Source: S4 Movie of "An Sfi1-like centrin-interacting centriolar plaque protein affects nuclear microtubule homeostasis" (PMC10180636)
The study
The authors study the Sfi1-like protein PfSlp in blood stages of the malaria parasite Plasmodium falciparum, which grow inside human red blood cells. They tag the endogenous protein with GFP and a glmS ribozyme (the "Slp" line), so that adding glucosamine (GlcN) lowers its mRNA, and they compare treated and untreated parasites.

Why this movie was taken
It is the untreated control (Slp line, no GlcN) of the live two-dye imaging, started in parasites around entry into the schizont stage. Magenta is SPY555-Tubulin, a live microtubule dye; cyan is 5-SiR-Hoechst, a live DNA dye; grey is transmitted light. Left panel: the two dyes on black; right panel: the same field with transmitted light added. Airyscan-processed confocal, maximum projections of z-stacks. One frame every 10 min, clock printed, 0 to 900 min. The caption gives image dimensions of 10 x 10 µm (taken to be each panel). Black bars at an edge are due to stage drift.

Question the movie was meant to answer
How do the microtubule and DNA signals of a parasite change over time, in shape, number and brightness, when the protein is not knocked down?

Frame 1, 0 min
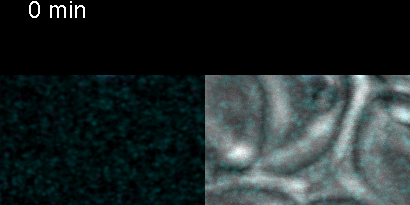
Plasmodium falciparum multiplies inside a red blood cell by schizogony: one nucleus divides repeatedly in shared cytoplasm, with the nuclear envelope kept intact, before daughter merozoites are cut out together. Each nucleus has a centriolar plaque, the parasite's centrosome equivalent, embedded in its envelope, and microtubules grow from its intranuclear side. In other work, these microtubules first form a hemispindle, then a compact mitotic spindle, then an elongated interpolar spindle as the DNA separates, and nuclei go on to divide out of step with one another. PfSlp resembles Sfi1, a centrin-binding centrosome protein in yeast, so it may help build or duplicate the plaque, or control its microtubules. Without GlcN the mRNA is not lowered, so this parasite should show the normal sequence, with SPY555-Tubulin reporting microtubules and 5-SiR-Hoechst reporting DNA.

At 0 min the red cells are packed together, their rims outlined in transmitted light, but no nucleus or spindle can be made out; both dyes are near background. The only hint is faint DNA and tubulin signal at the cut upper edge of the drift-shifted field, above a host cell with darker, granular contents. The parasite probably lies mostly just outside the imaged area, so its nuclear stage cannot yet be judged.

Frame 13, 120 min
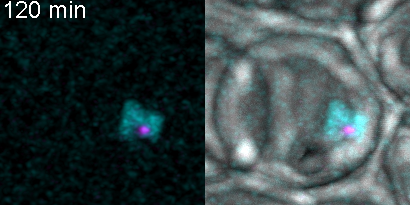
The parasite appears to enter its first mitosis in this interval, as its single nucleus replaces a loose microtubule array with a compact spindle. From 10 to 50 min SPY555-Tubulin is weak and mostly drawn out as a streak along the DNA, as expected of a hemispindle. At 60 to 70 min it shrinks to a short signal at the nuclear edge, and by 80 min it is one bright focus, which persists to 120 min. The microtubules have probably shortened and bundled at the centriolar plaque.

From 60 to 120 min the Hoechst-stained area doubles, from about 1.6 to 3.1 µm², and its total signal at least doubles. In other work, the change from hemispindle to early spindle coincides with the start of DNA replication (PMC10470535), so this rise fits genome replication, although dye uptake or chromatin compaction could add to it. At 120 min the DNA is notched and lobed around the focus but still one mass, so chromosome segregation is not yet shown.

The dark granules near the nucleus are probably hemozoin in the food vacuole, so at 0 min part of the parasite was already in view and only its nucleus was cut off.

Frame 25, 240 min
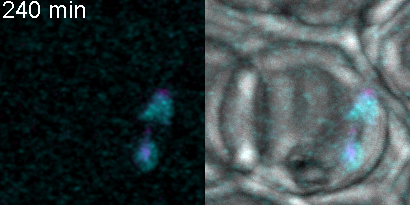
The parasite completes its first visible chromosome segregation, after a long hold and then a quick split. The compact spindle stays a single bright SPY555-Tubulin focus beside one DNA mass until 200 min, about two hours after it formed. The Hoechst signal stops rising at about 130 min and then falls, so replication was probably largely done well before the hold ended, leaving time for spindle maturation and kinetochore attachment. Depth or dye loss could also explain the fall.

At 210 min the focus dims and spreads, and by 220 min only a faint array is stretched along the elongated DNA, as expected of anaphase spindle extension. The dimming probably reflects tubulin spread over a longer, thinner array, perhaps with some depolymerization. By 230 min the DNA is already two masses with centres about 3 µm apart, each capped by tubulin on its outer side. The caps lie about 4 µm apart, within the 1 to 5 µm reported for interpolar microtubules (PMC10727503), and probably mark the separated poles.

At 240 min the masses lie closer, about 2.4 µm apart. One keeps tubulin at its outer edge; the other has tubulin over its DNA and a short extension toward its sister. These could be new hemispindles or remnants of the interpolar spindle. The dyes do not mark the envelope, so nuclear fission itself is inferred. This supports the earlier reading of the focus as a mitotic spindle.

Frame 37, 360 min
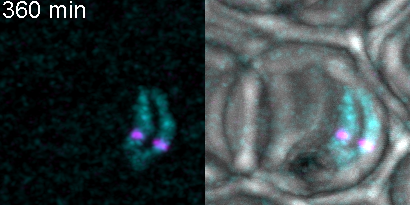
Both daughter nuclei appear to enter a second mitosis, each rebuilding a compact spindle from the tubulin left after the first split. By 260 min the extension toward the sister is gone and each DNA mass carries one small SPY555-Tubulin focus. The focus of the nucleus nearer the host-cell edge brightens first, at about 280 to 290 min, while its sister's stays weak. Both are bright by 330 min, probably as microtubules nucleate and bundle at each centriolar plaque. This could be a first small lag between the nuclei, although depth could dim one focus.

The DNA masses join from 270 to 300 min, but two foci persist and the DNA reopens into two strips between 310 and 330 min. The nuclei probably moved past each other and overlapped in projection rather than fusing. Total Hoechst signal more than doubles from 240 to 320 min, consistent with another genome replication, then falls by about a third by 360 min, so chromatin state, dye loss or depth must also affect it. By 360 min each nucleus is long, thin and dimmer, but still has one focus, so a second segregation has not been shown.

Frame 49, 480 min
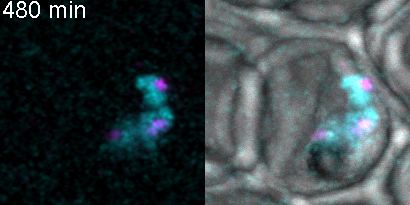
Both nuclei appear to go through their second segregation, about 10 min apart. Each holds a compact SPY555-Tubulin focus against its elongated DNA until 410 min. At 420 min the nucleus nearer the host-cell edge has swapped its focus for a dim array with weak spots about 1 µm apart, while its neighbour's focus is still bright. By 430 min the neighbour's focus has also given way to two weak spots less than 1 µm apart, and the first nucleus's spots are nearly 2 µm apart. This modest asynchrony suggests that each nucleus triggers anaphase locally despite the shared cytoplasm.

By 440 min one DNA mass stands clear of the rest across a gap, at the end farthest from the hemozoin, so at least one segregation is visible in the DNA itself. The remaining DNA spreads into an arc around the hemozoin. Tubulin collects again first on the far nucleus, compact and bright by 460 min, then as a close pair midway along the arc, and weakly beside the hemozoin. This fits four nuclei rebuilding microtubule arrays. The two stretched arrays each had one end near the middle, so the middle pair is probably one daughter of each division, but the DNA overlaps in projection and the pairing is not certain.

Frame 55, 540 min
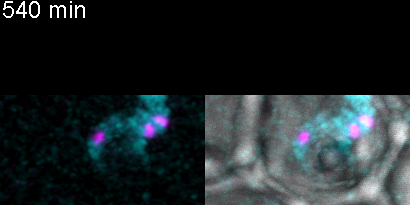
The parasite now most likely has four nuclei, each gathering its microtubules into a compact spindle for a third round of mitosis. The close tubulin pair midway along the DNA arc resolves into two separate foci by 500 min. They stay about 0.6 µm apart through 540 min without stretching, which fits two neighbouring nuclei, probably one daughter from each earlier division, better than one spindle in anaphase. The nucleus farthest from the hemozoin already has a bright focus at the start of the interval. The focus beside the hemozoin, weak at 480 min, becomes compact and bright by about 500 to 510 min, and the middle pair is brighter by 540 min. Microtubules are probably nucleating and bundling at each centriolar plaque, as before the previous division, with the hemozoin-side nucleus last.

The DNA farthest from the hemozoin fills out, consistent with renewed replication, while DNA near the hemozoin remains dimmer. Its boundaries still overlap, so the count of four rests on the foci. The fourth focus is last seen at 530 min; its absence at 540 min is due to drift. No new segregation is visible.

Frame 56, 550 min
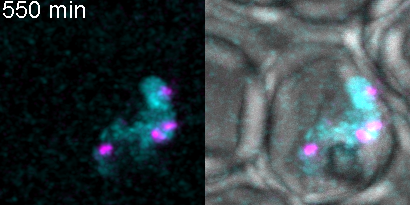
The parasite holds four mitotic nuclei that have not yet segregated their DNA. With the whole cell back in view, the fourth SPY555-Tubulin focus reappears at the outer edge of the DNA mass farthest from the hemozoin, confirming that drift had hidden it and strengthening the count of four.

That focus is smaller and dimmer than the other three in this frame, yet it was the first to become compact and bright after the second division, at about 460 min. Its nucleus is therefore unlikely to be late in building its spindle; a different depth or orientation could dim it. Its DNA is the brightest and most clearly bounded, which fits a nucleus ahead in replication, although compaction or an end-on view could add to it.

The middle pair stays about 0.7 µm apart, still bright and without a stretched array, which again fits two neighbouring spindles better than one in anaphase. The focus beside the hemozoin also stays compact. All four spindles are probably still in the hold that preceded the earlier divisions.

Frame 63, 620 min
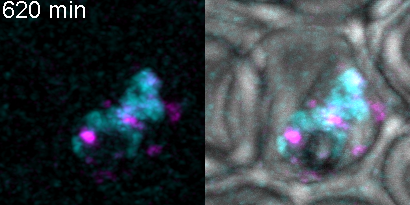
The nuclei are leaving their third mitotic hold one by one. The nucleus farthest from the hemozoin, which was the first to build its spindle, also goes first: its focus is bright again at 560 to 570 min, blurs at 580 min, and by 590 min has become two weak spots about 0.7 µm apart over the DNA. Only faint tubulin lies along that DNA at 610 to 620 min.

The middle spindles drift to about 1 µm apart by 610 min. By 620 min only one dimmer, drawn-out focus remains, and faint tubulin lies over the lengthened, patchy DNA between it and the far end. Loss of foci with tubulin spreading along DNA fits anaphase extension, as before, but the DNA overlaps and separated sisters are not visible. Beside the hemozoin, the spindle is still compact and bright, so this nucleus lags by at least 40 min.

Faint tubulin patches away from the DNA become clearer at 610 to 620 min. They have no Hoechst signal above background, so I do not count them as spindles. They could be cytoplasmic microtubules, but fixed schizonts showed none before cytokinesis (PMC8473725), or non-specific dye.

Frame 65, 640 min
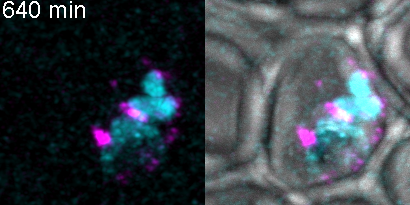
The nucleus farthest from the hemozoin, and probably one middle nucleus, appear to have finished their third segregation. The patchy DNA at that end condenses into compact bodies by 640 min: a rounded one at the tip, separated by a narrow gap from a broad, probably double mass below. Small SPY555-Tubulin signals sit at the outer edges of both, as on the daughters after the first division, and probably mark new hemispindles. One lies near a patch I had left uncounted at 620 min, so that patch may belong to a nucleus after all.

The remaining middle focus brightens again by 630 min and becomes a short row of spots along the DNA edge by 640 min. That weakens my anaphase reading of its drawn-out shape; it could be a spindle still holding, or overlapping arrays of new daughters.

Beside the hemozoin, the spindle stays compact and very bright against dim, diffuse DNA, now about an hour after the first spindle began to blur. Sister pairs and the total nuclear count remain unresolved.

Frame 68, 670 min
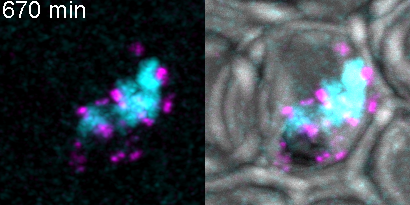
The last two nuclei to stay in the third mitotic hold now appear to go through anaphase, so this round has spread over more than an hour. Beside the hemozoin, the very bright spindle lengthens into a thick bar by 650 min, then breaks into a dimmer array with two main spots across the DNA at 660 min. By 670 min the SPY555-Tubulin sits as two foci about 1.5 µm apart, with DNA between them, probably at the two separating poles.

The middle focus draws out into a row of spots about 2 µm long by 660 min, and by 670 min its brightest signals are at the two ends. This favours the reading that it was a spindle still holding at 640 min. Separate sister DNA masses are not resolved at either site.

The nucleus at the far tip brightens in Hoechst and gathers a compact tubulin focus by 670 min, so it may already be preparing another round. Tubulin spots along the parasite's edge beyond the hemozoin also become brighter but lack visible DNA, so their identity stays open.

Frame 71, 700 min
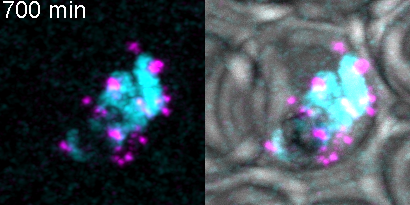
The nucleus beside the hemozoin completes its third segregation, confirming the anaphase reading at 670 min. Its DNA forms two dim clumps by 680 min, and by 700 min these lie on opposite sides of the hemozoin, each with tubulin and with foci about 2.6 µm apart. The sisters have thus kept moving apart after the split, probably carried partly by cytoplasmic rearrangement.

The daughter nearer the other nuclei already has a compact, bright SPY555-Tubulin focus. The middle site also resolves into at least two DNA masses from 680 min, one with a strong focus and another crossed by a short tubulin bar at 690 to 700 min, perhaps a forming spindle. The tip focus enlarges against very bright DNA, so some nuclei are probably entering a fourth mitosis. Freshly separated DNA near the hemozoin is dimmer than DNA at the tip, which fits unequal progress through replication.

About eight nuclei are expected, but overlap prevents a count. Small tubulin spots around the rim persist without clear DNA.

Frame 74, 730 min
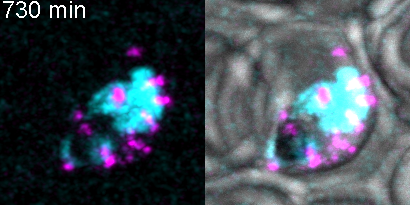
The better-stained nuclei away from the hemozoin appear to be holding in a fourth mitosis, with no new segregation visible. Their Hoechst signal is modestly higher by 730 min than at 700 min, probably because replication continues and the nuclei crowd together; much of it now sits at the display maximum, which hides gaps and makes the DNA look more continuous than it may be. One middle spindle stays large and compact throughout. Near the tip and lower along the same edge, SPY555-Tubulin forms doublets by 720 to 730 min, one spot over the DNA and one just outside, about 0.3 to 0.5 µm apart. They could be the two poles of one spindle, or an intranuclear spindle beside one of the rim spots.

The two sisters beside the hemozoin stay dim and stretched around it, consistent with later progress. The inner sister's compact focus breaks into a short, uneven row of spots while its DNA remains dim, so my hint that it was entering a fourth mitosis is now less certain.

Rim tubulin spots shift and cluster between the hemozoin and the bright nuclei, still without clear DNA, so they are not a nuclear count.

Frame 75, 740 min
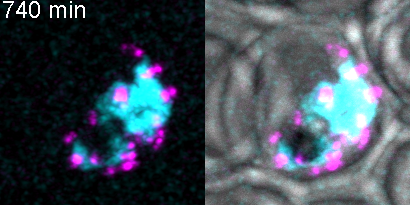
The parasite is still holding most of its bright nuclei in mitosis. The middle spindle stays large and compact beside its DNA. At the tip and along the same edge, the doublets persist, with one spot on the DNA and a partner just outside, about 0.4 µm away. This gap has barely widened, so poles separating in anaphase look unlikely. In other work, a compact spindle is about 0.56 µm long and its microtubules start in a DNA-free zone inside the nucleus (PMC8473725), so both spots could belong to one spindle that lies partly clear of the DNA. The partner could instead be outside the nucleus, but cytoplasmic microtubules of future merozoites were found only as nuclei neared their last mitosis, at about 15 genomes (PMC10727503), and about eight nuclei are expected here. Without an envelope marker I cannot choose.

Around the hemozoin, the outer sister now carries a larger, brighter SPY555-Tubulin focus over its DNA, so it is probably rebuilding a spindle. The inner sister's dim DNA spreads along the hemozoin edge beside several tubulin spots, so its stage remains unclear. No new segregation is resolved.

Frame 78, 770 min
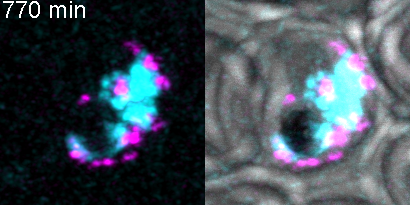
The inner sister beside the hemozoin now gathers its microtubules, while most other nuclei stay in the mitotic hold. Its scattered SPY555-Tubulin spots merge into one large, bright focus by 760 min, lying mostly beside its DNA, and the adjoining DNA becomes brighter and more compact. By 770 min the tubulin is a pair, one spot on the DNA and one just off it, about 0.4 µm apart, like the doublets of the other nuclei. It is thus probably entering its fourth mitosis after all, later than the better-stained nuclei.

The doublets at the tip and upper edge also persist about 0.4 µm apart, so whatever they are, they are stable, as expected of held spindles. The middle spindle becomes slightly longer and uneven at 770 min while nearby dim DNA breaks into small clumps, possibly the start of anaphase, but one frame cannot show this. The narrow gap across the bright DNA probably separates neighbouring nuclei rather than new sisters.

Hemozoin looks rounder and denser by 770 min, with tubulin spots lined along the parasite edge beneath it. This could reflect reorganization before segmentation, but no merozoite outlines are visible.

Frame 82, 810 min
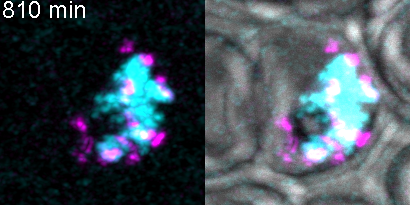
The nuclei beside the hemozoin now catch up, while the better-stained ones remain in the mitotic hold. The outer sister's dim DNA shifts along the parasite's edge and, by 810 min, most likely gathers into a compact clump with a large SPY555-Tubulin focus, as expected of a fourth-round spindle. The clump shifts by more than 0.5 µm and its focus by about 1 µm in the last 10 min, so its identity is probable rather than certain.

Near the inner sister, the large tubulin mass draws into a row of spots by 800 min. At 810 min there is a focus on bright DNA and a short bar off it. The bar may be microtubules outside the nucleus or part of an array in a DNA-free part of it; the dyes cannot separate these.

The middle spindle stays compact, so the possible anaphase at 770 min is not supported. At the upper edge, a nucleus bulges outward with tubulin stretched over its DNA, perhaps starting segregation, but only in this frame. Tubulin around the hemozoin keeps rearranging without visible merozoite outlines.

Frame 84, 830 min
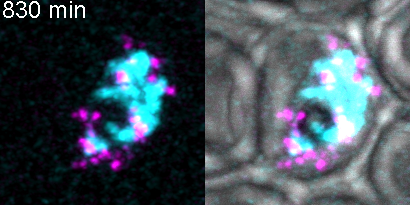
Some peripheral nuclei may be leaving the fourth mitotic hold, but separated sisters cannot be resolved. The upper-edge nucleus narrows at 820 min, with SPY555-Tubulin near its tip. By 830 min the bulge is gone, its DNA has merged into a continuous band, and only spots just off it stay bright. The tip nucleus also has only weak tubulin left over its DNA. This could be spindle disassembly or anaphase, but rotation of the crowded nuclei could equally shift the spots off the DNA in projection, and one frame cannot decide. The middle spindle remains compact, so any exit is still out of step.

Beside the hemozoin, the focus-bearing clump lies back along the parasite edge from 820 min, 0.5 to 1 µm from its 810 min position. Such jumps suggest cytoplasmic rearrangement and keep its identity uncertain. The bar beside the inner nucleus is lost by 830 min, while tubulin spots multiply along the nearby edge without DNA. No merozoite outlines are visible, so these cannot be assigned to daughter-cell assembly.

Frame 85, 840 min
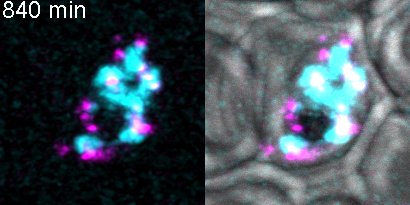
The nuclei rearrange and become easier to tell apart, and several peripheral ones carry tubulin on their DNA, so rotation rather than exit from mitosis probably explains the off-DNA spots at 830 min. The continuous DNA band opens into a tapered tip nucleus, a rounded nucleus around the still-compact middle spindle, and a mass along the upper edge. That last mass now has two bright SPY555-Tubulin foci about 0.5 µm apart on its DNA. They could be two neighbouring spindles or the poles of one.

The tip nucleus has tubulin at both ends, about 1.2 µm apart, which could mean anaphase, but no separated sisters are visible.

Beside the hemozoin, the outer nucleus gathers into a fuller clump with tubulin along its outer side. The inner nucleus keeps a large focus that extends beyond its DNA, either into a DNA-free part of the nucleus or into the cytoplasm. No merozoite outlines are visible.

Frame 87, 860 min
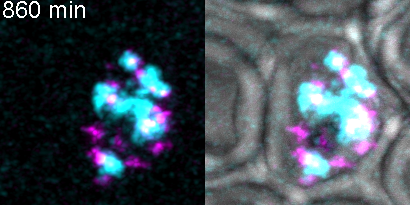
The tip nucleus now separates clearly from its neighbours, possibly by completing its fourth segregation. Its tapered DNA thins at 850 min and by 860 min leaves a rounded body about 1 µm wide with SPY555-Tubulin on it, across a gap from the upper-edge DNA. This is what anaphase would leave after the two-ended tubulin at 840 min, but the nuclei also shift and probably turn, so two overlapping nuclei could simply have come apart in projection. The upper-edge foci stay about 0.5 µm apart, favouring neighbouring spindles over elongating poles.

The middle spindle persists but shrinks, with a partner spot at the edge of its DNA about 0.7 µm away. The inner hemozoin-side nucleus now overlaps brighter DNA, with foci on and beyond it.

Around the hemozoin, rounded tubulin spots become ragged clusters and short strands without clear DNA. These could be cytoplasmic microtubules, but subpellicular arrays are known only from nuclei near their last mitosis (PMC10727503), and no merozoite outlines are visible, so their identity stays open.

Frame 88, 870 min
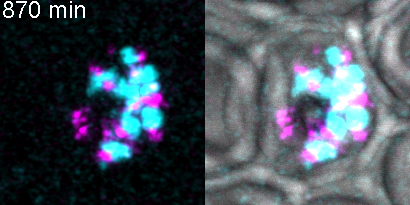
The parasite's nuclei pull apart into compact, rounded bodies, and in this frame more of the SPY555-Tubulin lies at their edges or between them: about 40 % of the bright signal is over strongly stained DNA, against about 60 % at 860 min. New hemispindles, or spindles seen at the rim of turned nuclei, would both give this.

On the inner side of the hemozoin, the broad DNA mass with bright foci on it becomes two round nuclei about 1 µm across with a narrow gap between them. One carries a tubulin cap on the side facing away from its neighbour, the other on its flank, so they lack the opposed caps of the first daughters. They could be fourth-round sisters, but the whole cluster also shifts, and two overlapping nuclei could simply have been turned into view.

The tip nucleus likewise has tubulin beside it, no longer on it, and the middle spindle's focus lies at the rim of dimmer DNA. A bright tubulin bar about 1.5 to 2 µm long crosses between the central nuclei; it may be an elongating spindle or merged neighbouring arrays.

Roughly eight or nine DNA bodies can be distinguished, too uncertain to prove a completed round. Tubulin clusters beyond the hemozoin still lack DNA, and no merozoite outlines are visible.

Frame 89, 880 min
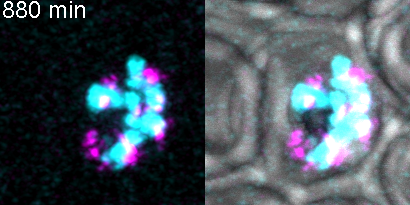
The nuclei reshuffle around the hemozoin, and several again carry compact SPY555-Tubulin on their DNA, with about 60 % of the bright signal over strongly stained DNA, as at 860 min. The shift of tubulin to the nuclear edges at 870 min was therefore brief and probably partly viewing angle. Beside the hemozoin, the ragged, dim nucleus of the middle spindle is replaced by a full, bright DNA mass with one focus on it and smaller spots at its edge. Ten minutes is short for that much replication, so compaction, rotation or overlap of two nuclei is likelier.

The central tubulin bar breaks up, leaving small spots between separate DNA bodies, as expected if it was an elongated spindle disassembling, though merged arrays could also have moved apart. The two rounded nuclei can no longer be followed as a pair, so they cannot be shown to be sisters. Near the lower end of the arc, a new bar about 1.5 µm long runs from between two DNA bodies along one's side, possibly anaphase or neighbouring arrays.

Roughly eight to ten DNA bodies are now distinguishable. That could include some fourth-round divisions finishing out of step, but it is too close to the eight expected after three rounds to prove it. No merozoite outlines are visible.

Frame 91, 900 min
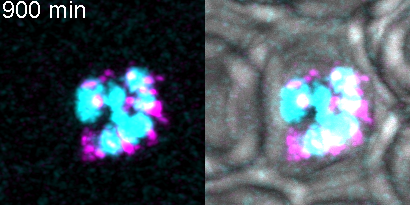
The parasite ends the movie still a multinucleate schizont, with divisions out of step. At the tip, the DNA resolves at 890 min into two rounded bodies, each with a SPY555-Tubulin focus, about 0.8 µm apart. They overlap again by 900 min while two foci remain, so these are probably two nuclei, perhaps sisters. At the lower end, the long bar shortens slightly into a rod outside the DNA, then a wedge between nuclei, while a short bar appears on the adjoining DNA. This favours neighbouring arrays over the anaphase I suggested at 880 min.

The hemozoin-side nucleus keeps a focus on its DNA and a separate tubulin cap at its rim, which could be two spindles in overlapping nuclei, or a spindle beside microtubules outside the nucleus. A tubulin wedge also grows off the DNA along the outer edge; without an envelope or daughter-cell marker its identity stays open.

Overall, the untreated parasite showed repeated spindle assembly, dimming and DNA separation, clearly through two rounds and, with more overlap, a third. A fourth is probably under way, but overlap prevents a final count, and no merozoite outlines are visible.

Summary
*Plasmodium falciparum* multiplies by repeated nuclear division in shared cytoplasm. In each round, intranuclear microtubules gather into a compact spindle, hold, then stretch and dim as the DNA separates. This untreated parasite went from a hemispindle-like streak (10 to 50 min) to its first compact spindle by 80 min, held it as one SPY555-Tubulin focus until 200 min, and had two DNA masses by 230 min. Both nuclei rebuilt foci from 260 min and left their second hold about 10 min apart, at 420 and 430 min. Four foci were resolved from 500 min. Third-round exit spread from about 580 to 660 min, the nucleus beside the hemozoin going last. New compact foci then formed on brighter DNA, probably a fourth round, with roughly eight to ten DNA bodies distinguishable by 880 min. From about 610 min, tubulin also appeared away from visible DNA, later gathering into clusters and wedges. At 900 min the parasite was a multinucleate schizont without visible merozoite outlines.

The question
The movie answers this partly. Through two rounds, and less clearly a third, the sequence holds: a weak array becomes one bright compact focus per nucleus (80 to 200, 330 to 410, 500 to 570 min), then a dim, stretched array (220 to 230, 420 to 440, 590 to 660 min). DNA goes from one mass to two (230 min), to an inferred four supported by four poles at 430 min and four foci from 500 min, then to more. Hoechst signal roughly doubles as each of the first two rounds of spindles forms, then falls during the hold, so it is not a pure measure of DNA content; after about 650 min parts of it reach the display maximum. After about 700 min, overlap and tubulin off the DNA prevent reliable counts or sister tracing. Because this is one untreated parasite, it cannot show what PfSlp does without treated cells.

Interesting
1. The nucleus farthest from the hemozoin is first to rebuild its spindle (460 min) and first to leave the third hold (580 min); the one beside the hemozoin is last at both, leaving over an hour later and staining dimly. Nuclei may compete for limiting replication proteins, as modelled in PMC13408688. The lag is fairly sure, a positional cause is speculative, and dim staining could partly be optical. Test: track a replication marker and plaque marker in 3D across many parasites.

2. Tubulin spots without detectable DNA appear from about 610 min and become clusters by 860 to 900 min. Simple dye build-up over time is less likely, because the GlcN-treated parasite filmed with the same dyes showed almost none until about 810 min. Subpellicular microtubules would be early, since they are reported near the last mitosis (PMC10727503), and microtubules off the DNA can still be inside the nucleus (PMC8473725). Their presence is fairly sure, their identity is not. Test: expansion microscopy with tubulin, centrin, envelope and inner-membrane-complex markers.

3. The compact spindle lasts about two hours in round one, yet stretches and separates the DNA within about 30 min. A wait for replication, spindle maturation or kinetochore attachment could explain this. Live DNA dyes can slow mitosis (PMC8473725), but the untreated parasite filmed without Hoechst also held its first spindle for two hours or more. The timing is sure for this cell, the cause is a guess. Test: image kinetochore and replication markers while inhibiting replication.

